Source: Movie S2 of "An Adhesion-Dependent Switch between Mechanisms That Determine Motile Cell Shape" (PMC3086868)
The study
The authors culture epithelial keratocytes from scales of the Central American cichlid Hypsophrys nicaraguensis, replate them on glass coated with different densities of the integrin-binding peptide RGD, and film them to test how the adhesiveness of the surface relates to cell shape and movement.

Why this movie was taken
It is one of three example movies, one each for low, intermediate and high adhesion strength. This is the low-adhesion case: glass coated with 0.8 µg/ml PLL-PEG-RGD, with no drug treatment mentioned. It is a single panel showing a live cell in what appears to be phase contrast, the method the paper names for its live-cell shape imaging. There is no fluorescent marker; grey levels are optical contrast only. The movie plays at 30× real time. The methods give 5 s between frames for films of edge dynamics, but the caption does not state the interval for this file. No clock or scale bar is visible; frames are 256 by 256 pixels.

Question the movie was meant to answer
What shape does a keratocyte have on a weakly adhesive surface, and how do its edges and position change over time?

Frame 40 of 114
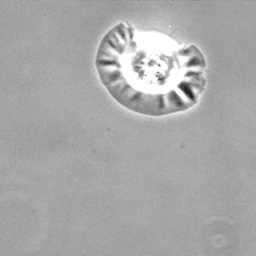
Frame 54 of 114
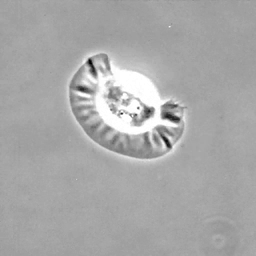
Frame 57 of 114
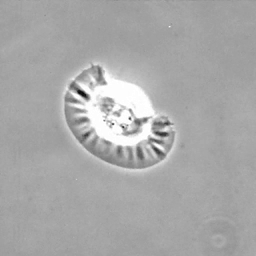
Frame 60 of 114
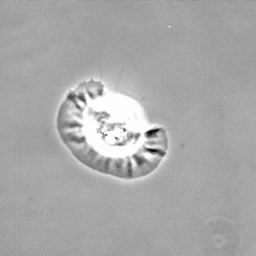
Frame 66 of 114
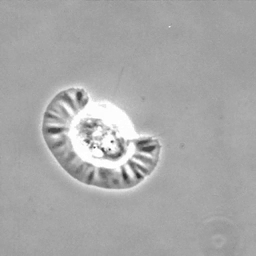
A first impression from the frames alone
Rear-corner collapse and rebuilding may recur at a rough interval. Seen: each corner passes repeatedly through smooth lobe, dark gathered band, frayed tuft and new lobe. On the contact sheets, collapsed or strongly gathered states recur about every ten frames (retracting wing near 36, 46, 60, 70, 78-81, 97, 107; formerly advancing wing near 57, 68, 88, 104, 110, with a weaker one near 78). Sampling is sparse, states are judged by eye and some intervals are longer or shorter. Inference: this could be a stick-slip cycle of myosin loading against few attachments, timed either by tension build-up or by the distance needed to replace one corner's worth of sheet. The notes described each collapse but did not test for periodicity. Other work has described left-right alternating rear retraction in keratocytes, so a crumpling low-adhesion version is plausible.

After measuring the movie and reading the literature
Rear-corner crumpling recurs, but no rhythm is shown
The two back corners of one weakly attached fish skin cell each shrank about ten times and rebuilt, but the gaps between these collapses could not be told apart from random fluctuation, and what sets them off is not known.

In this one cell on weakly adhesive glass, each rear corner shrank ten times in 108 unique frames and rebuilt in between. By eye the corner gathers into dark bands, frays into a tuft with thin threads and regrows as a lobe. That part of the observation is confirmed. Repeated, flashed and recentred frames do not explain it.

A rough ten-frame interval is not shown. Collapses came every 10.0 frames on the right and 10.4 on the left, but persistent noise through the same event picker gives 9.4 and 9.2, with spreads that do not differ clearly (p=0.34 and 0.08). Wing area has no autocorrelation peak beyond noise (p=0.56 and 0.48). Some results lean the other way: right-wing darkness near 13 frames (2 of 40 uncorrected p-values), the reader's right-hand list (p=0.07) and the left collapses. They disagree on side and measure. The method finds a precise synthetic cycle, and the shape wave of the high-adhesion cell in aspect ratio, but misses most cycles with 20% jitter and half the variance. A loose cycle remains possible.

The first test a trigger needs failed. Dark folds drift along the sheet toward both corners, and across their width they creep forward at about 1 pixel per frame while the cell moves about 3; 718 of 918 matches were nearer to standing still than to moving with the cell, and an imposed shift was recovered correctly. It was tempting to say that arriving folds set off collapses. But upstream folds were darker than average before only 6 of 10 right and 3 of 9 left collapses (p=0.26 and 0.94). I therefore keep the fold motion as something seen and leave the cause of collapse open.

Myosin stick-slip cannot be judged: neither myosin nor adhesions are imaged, and time cannot be separated from distance because speed barely varies. The paper's maps show fast inward actin flow at the rear sides of low-adhesion cells, lowered by blebbistatin, which makes irregular corner contraction unsurprising.

The source paper reports variable retraction and plots rear edge velocity, with autocorrelation only at the front centre. Figures 1, 3, 6 and 8 add no corner timing. Two relevant papers, on trailing-edge oscillation and on lamellipodial wrinkling, could not be opened. No second low-adhesion movie is long enough; the intermediate cell shows no rhythm.

Verdict: crumpling real, rhythm unproven, cause untested.

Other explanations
1. Folds carried to the corner set off each collapse (18%). For: folds drift toward both corners. Against: event-triggered test negative on both sides; upstream-to-corner lag correlations passed in 2 of 24 comparisons, both right wing. Earlier numbers for folds being drawn inward at the corner lie along the fold, where patch matching is ambiguous, so I do not rely on them.

2. Stick-slip myosin loading clock in each corner (10%). For: left collapse intervals p=0.08; reader's right list p=0.07; right-wing darkness hint. Against: no wing-area or edge rhythm; hints differ between wings and measures and do not survive correction. Myosin and adhesions not imaged.

3. Distance clock, one corner's worth of sheet (4%). Cell speed is nearly constant (3.67 px/frame, CV 0.16), so time and distance cannot be separated here.

4. Left-right alternation (3%). No clear antiphase peak; significance untested.

5. Video artefact (below 1%). Repeated, flashed and recentred frames do not line up with the events.

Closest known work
Nearest opened: PMC3086868, the source paper. Same: variable low-adhesion edge retraction and fast rear-side flow. Left as new: only a count and timing of corner collapses in one cell, with no rhythm shown.

PMC10449835 (opened): slow-mode keratocytes with swollen front and thinned rear sheet; no corner cycle in the passages read.

PMC5039689 (opened): mentions load-and-fail dynamics versus frictional slippage for keratocytes on gels of different stiffness; no corner cycle in the passages read.

Not opened, leads only: ref 54 of the source (oscillatory trailing-edge retraction), searched without success; Lou et al. 2021, 'Elastic wrinkling of keratocyte lamellipodia driven by myosin-induced contractile stress', seen in a reference list, not found by search. They may already cover alternating retraction and the radial folds.

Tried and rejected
Folds triggering collapse: event-triggered darkness, negative. Ten-frame clock: autocorrelation, spectrum, interval CV on dark bands, on area collapses and on the reader's list. Left-right cross-correlation, no surrogate test. Fixed-angle lag correlation, 2 of 24 passed. Darkness against wing-area change: left wing only, r=-0.35 before and +0.27 after the dark peak; right wing lacks it. S1 folds: weaker drift, 0.5-2 deg per frame, mostly little better than zero shift. S4 fold tracking failed. S3 area and solidity did not show the wave, aspect ratio did.

